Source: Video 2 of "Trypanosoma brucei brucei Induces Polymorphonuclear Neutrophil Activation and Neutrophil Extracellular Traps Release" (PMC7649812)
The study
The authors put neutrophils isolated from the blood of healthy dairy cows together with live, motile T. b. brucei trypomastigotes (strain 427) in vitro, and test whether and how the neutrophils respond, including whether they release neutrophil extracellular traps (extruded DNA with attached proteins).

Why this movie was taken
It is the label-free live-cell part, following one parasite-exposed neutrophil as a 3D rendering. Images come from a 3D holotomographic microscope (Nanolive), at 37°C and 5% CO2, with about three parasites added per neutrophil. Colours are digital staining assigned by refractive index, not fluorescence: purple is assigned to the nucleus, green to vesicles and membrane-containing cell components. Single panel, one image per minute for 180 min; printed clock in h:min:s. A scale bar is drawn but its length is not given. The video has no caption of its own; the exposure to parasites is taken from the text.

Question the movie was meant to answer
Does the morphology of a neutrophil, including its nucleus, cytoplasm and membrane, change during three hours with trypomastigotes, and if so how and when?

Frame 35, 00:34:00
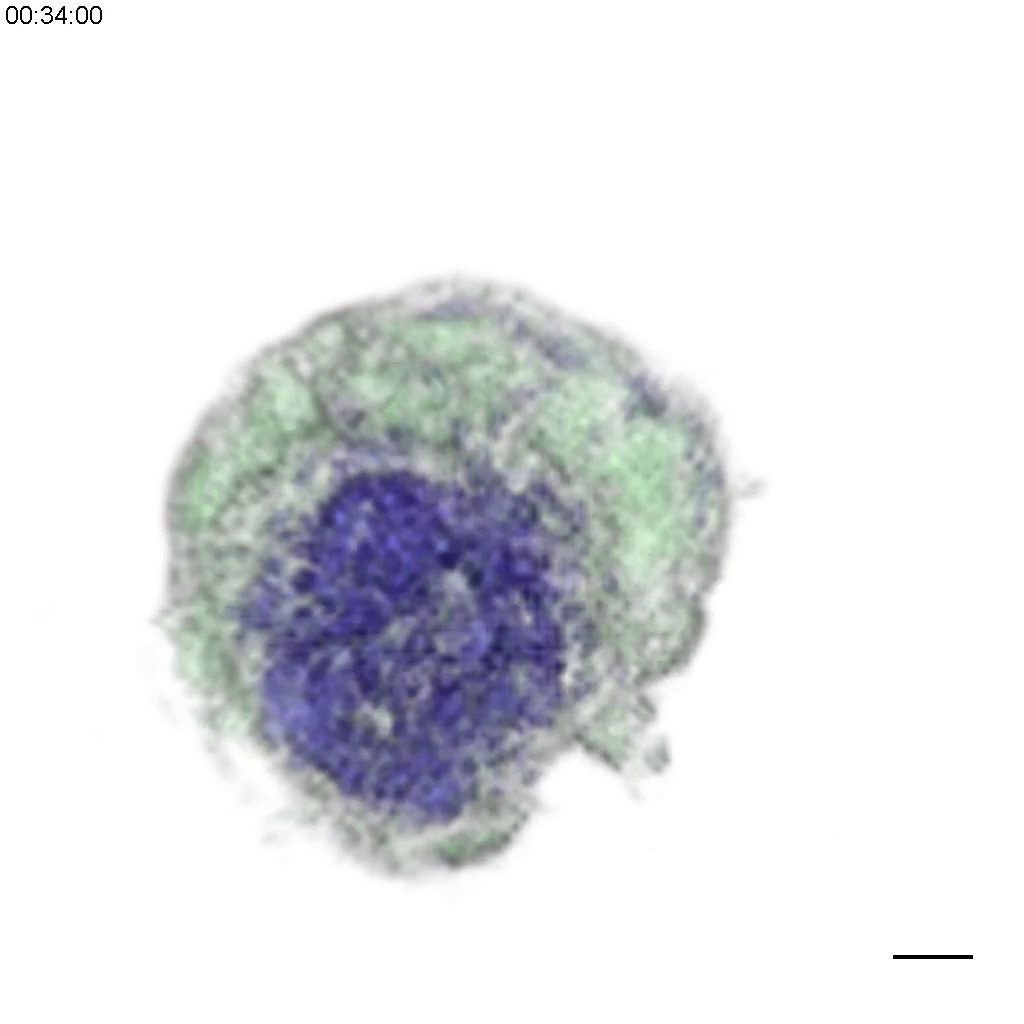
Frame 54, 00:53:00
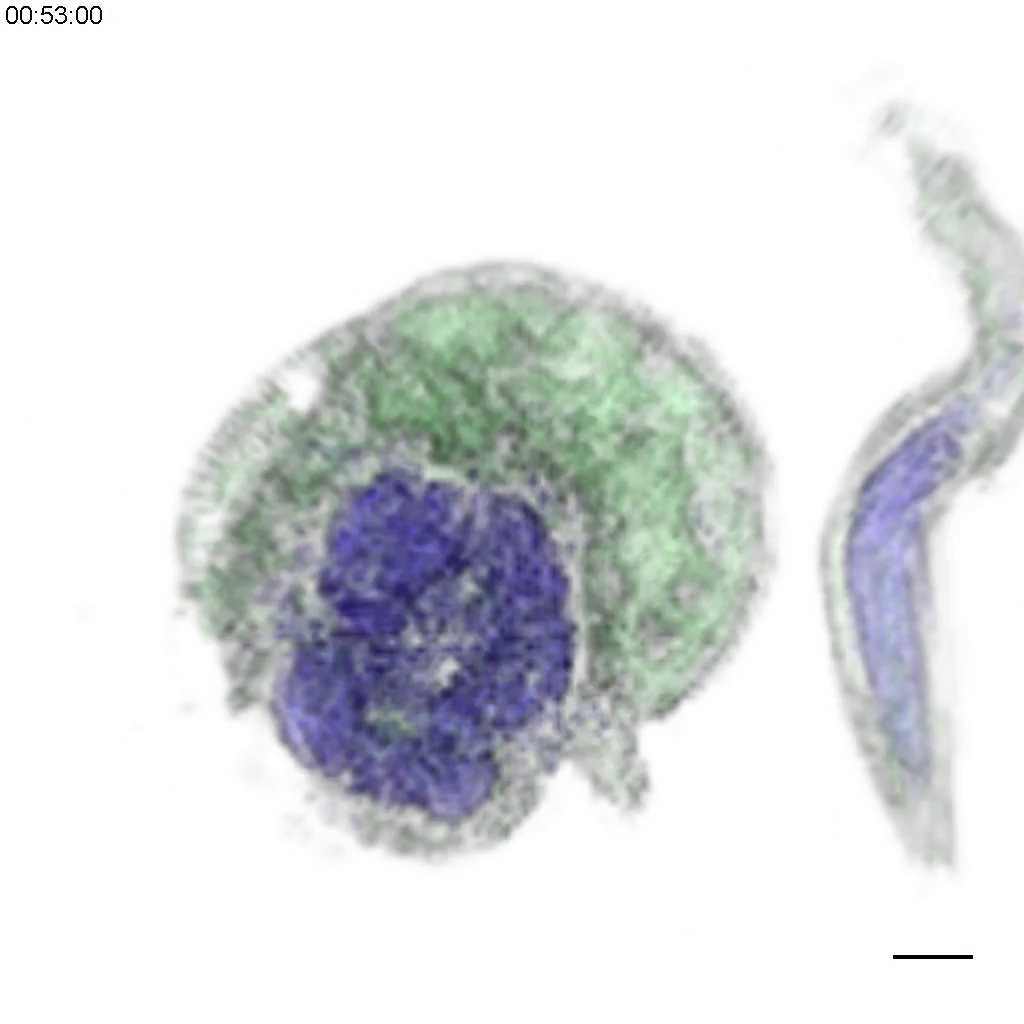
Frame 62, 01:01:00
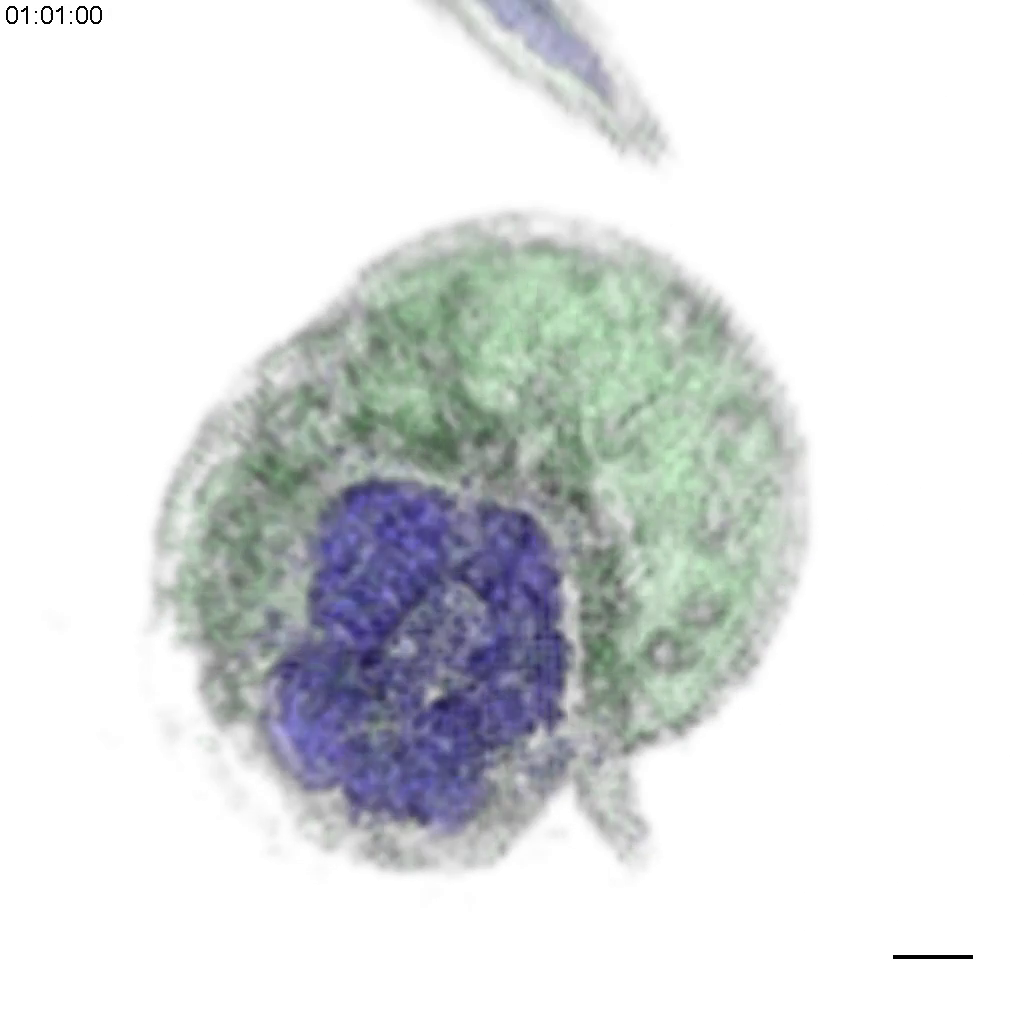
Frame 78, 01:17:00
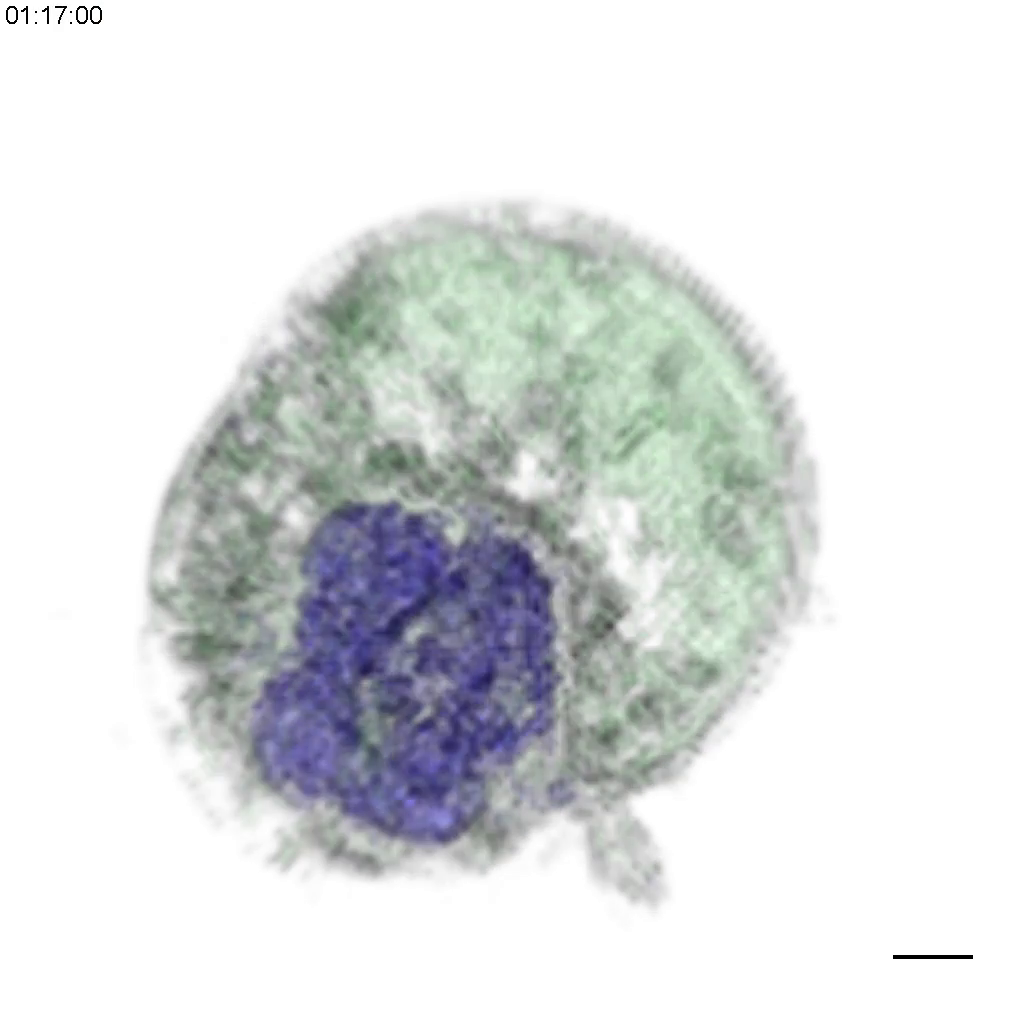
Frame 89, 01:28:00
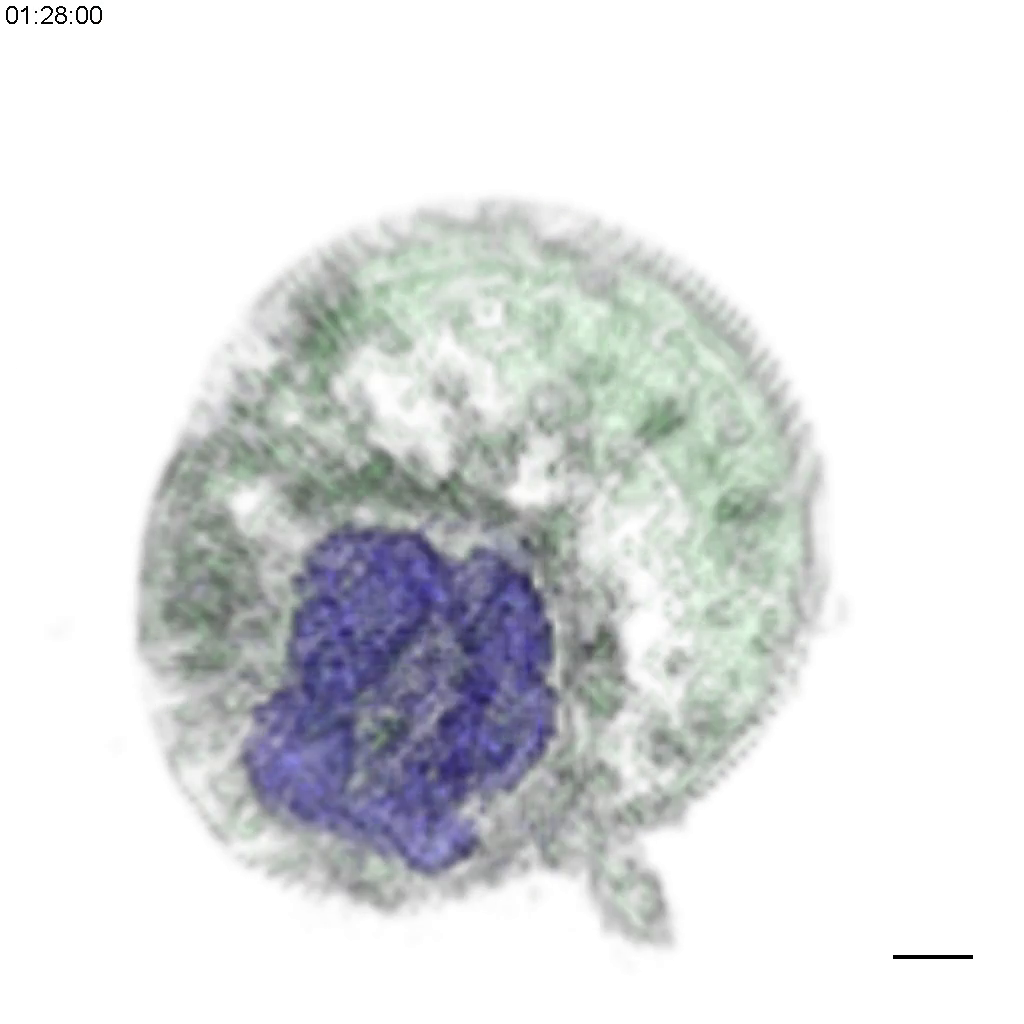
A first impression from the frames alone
The membrane becomes permeable around a still-lobed nucleus, the opposite order from classical NETosis. Seen: distinct lobes around a paler centre persist from about 42 to 148 min, and the nucleus-assigned area does not expand. From the notes: SYTOX Green starts entering at about 29 min and plateaus near 110 min, while the dye still shows lobes until about 89 min. Known from other work: in stimulated human neutrophils chromatin swells and fills the cell before the membrane ruptures. Inference: this is slow lytic death, or a programme stopped before chromatin expansion. It would score as SYTOX-positive in a NET assay without any visible NET.

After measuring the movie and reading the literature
One neutrophil leaks before its lobed nucleus unfolds
One cattle neutrophil filmed among trypanosomes ballooned and slowly became leaky while its nucleus kept its lobes and never filled the cell, and the published movie's clock turns out to be rotated so that its last half hour is really its first.

Neutrophils are classically thought to release traps by unfolding chromatin until it fills the cell, after which the membrane bursts. The first reader saw the reverse. In this one cell the order holds, after a correction to the timeline; the cause and the death pathway cannot be tested, because there is no unexposed live movie, marker or inhibitor for it.

The movie is cyclically rotated. Its apparent collapse at 2:29 is a join, and the last frame runs smoothly into the first. Matching to Video 1, the same recording with DNA dyes, places frames 1-149 31 minutes later than printed and frames 151-181 at the start. The reader's 29, 89 and 110 min become about 60, 120 and 141 min. The order is unaffected, but the paper's rendered '180 min' panel is a cell at about 30 min.

On the corrected clock the cell shrinks for 30 min, blebs and balloons from 38-42 min, and admits SYTOX from about 58 min, brightening until the display clips. DNA dye shows a lobed ring before and after entry: 489 px at 3-7 min, 507-520 px in selected frames at 89-120 min. Refractive index shows lobes to 178 min. Chromatin never fills the cell, and no extracellular DNA is resolved.

Some measurements pull the other way. Weak, noisy DRAQ5 area rises from 354 px at 40-45 min to 508 at 60-63, so modest loosening before or at entry is not excluded. The purple area rises 24% and falls back late in the movie. After 120 min the dark centre fades, but clipping prevents reading it.

Two of six fully visible cells became clearly SYTOX-positive, both lobed in refractive index at entry; the second did not balloon. Four of four others bleb or swell yet stay essentially dye-negative. Swelling alone therefore does not predict permeabilisation.

Slow lytic death without NET release during filming is most likely (about 60%). A permeability-first NET programme remains possible: ionomycin-treated human neutrophils become porous first and leak DNA later, so the order opposite to PMA does not exclude NETosis. Light every minute with two DNA dyes could be the trigger.

The paper partly contains this: Figure 4C shows the ring-shaped nucleus and the Discussion reports no significant nuclear-area change, while the Results describe extracellular DNA and nuclear expansion. Fixed samples show real traps; only the live-cell evidence is at stake. This is a new example of a known kind; the rotated clock and saturated dye are the firmer findings.

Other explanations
1. Permeability-first (ionophore-type) NETosis filmed before DNA leaks, about 20%. For: ionomycin makes human neutrophil membranes porous within 15 min and DNA leaks later (PMC5423591); partial nuclear area rise around entry. Against: no leak resolved in about 120 min after entry.
2. Late apoptosis with secondary necrosis, about 10%. For: fits small, non-ballooning, lobed cell A. Against: cell T balloons.
3. Classical swelling-first NETosis, about 5%. For: the paper's text says nuclear expansion and lysis; DRAQ5 area rises modestly from about 45 min. Against: chromatin never fills the cell; the large DRAQ5 discs are clipped; the '180 min' image is an early cell.
4. Another or mixed programme, about 5%.
Trigger, separate from pathway and undetermined: parasite, phototoxicity, dye toxicity or ageing in vitro. For light/dye: fluorescence every minute with two DNA dyes, DRAQ5 falls in the first 30 min in all six cells, all but A bleb. For parasite: fixed NET counts 28.3% exposed vs 6.25% unexposed, a different assay without this illumination.
Digital-staining artefact: excluded as sole cause of the lobes in T, since dyes show them too.

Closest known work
Nearest: PMC5423591 (opened). Human neutrophils, live imaging: ionomycin makes membranes porous within 15 min with PI-positive nuclei, then DNA leaks; PMA swells nuclei first; necrotic cells keep DNA inside. Same: permeability before cell-filling nuclear expansion, and the warning about endpoint assays. Differs: human, ionophore, DNA leaks afterwards. Left as new: this order in one bovine neutrophil in a trypanosome co-culture, preceded by ballooning, with no leak in 120 min, plus the correction of the movie clock.
PMC6138659 (opened): NETosis with PMA, also LPS and ionophore; lobes lost, chromatin fills the cell, membrane ruptures at about 116 min. Opposite order.
PMC4237235 (opened by keyword): ESAT-6 causes neutrophil necrosis and NETs per abstract; returned passages did not test order.
PMC8355521 (opened by keyword): T. brucei lipophosphoglycan induces NETs; no live order in returned passages.
PMC6294780 (abstract only): macrophage pyroptosis; a lead.
PMC7132277 (Thiam 2020): not available.

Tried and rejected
Printed clock as real time: rejected, rotated by 31 min. Reversion to a compact cell (frames 150-181) as biology: rejected, it is the start of the recording. Time-reversed tail: rejected, size correlation -0.61. Outline-size matching of the tail alone gave an ambiguous lag (best -1 at r 0.83, but +5 at 0.80), so the image registration was used. DRAQ5 disc growth as chromatin expansion: rejected after 85 min, clipped; the earlier, unclipped rise from 354 to 508 px is real in the numbers but noisy, and is kept as evidence against. SYTOX area after 120 min: not interpretable. Nuclear area against the 90 µm² NET threshold: abandoned, scale bars appear inconsistent. Fixed-threshold areas for cells B-F: qualitative only, dim swollen cytoplasm falls below threshold. Early purple area (frames 150-181 and 1-10): not nuclear, it fills most of the compact cell.

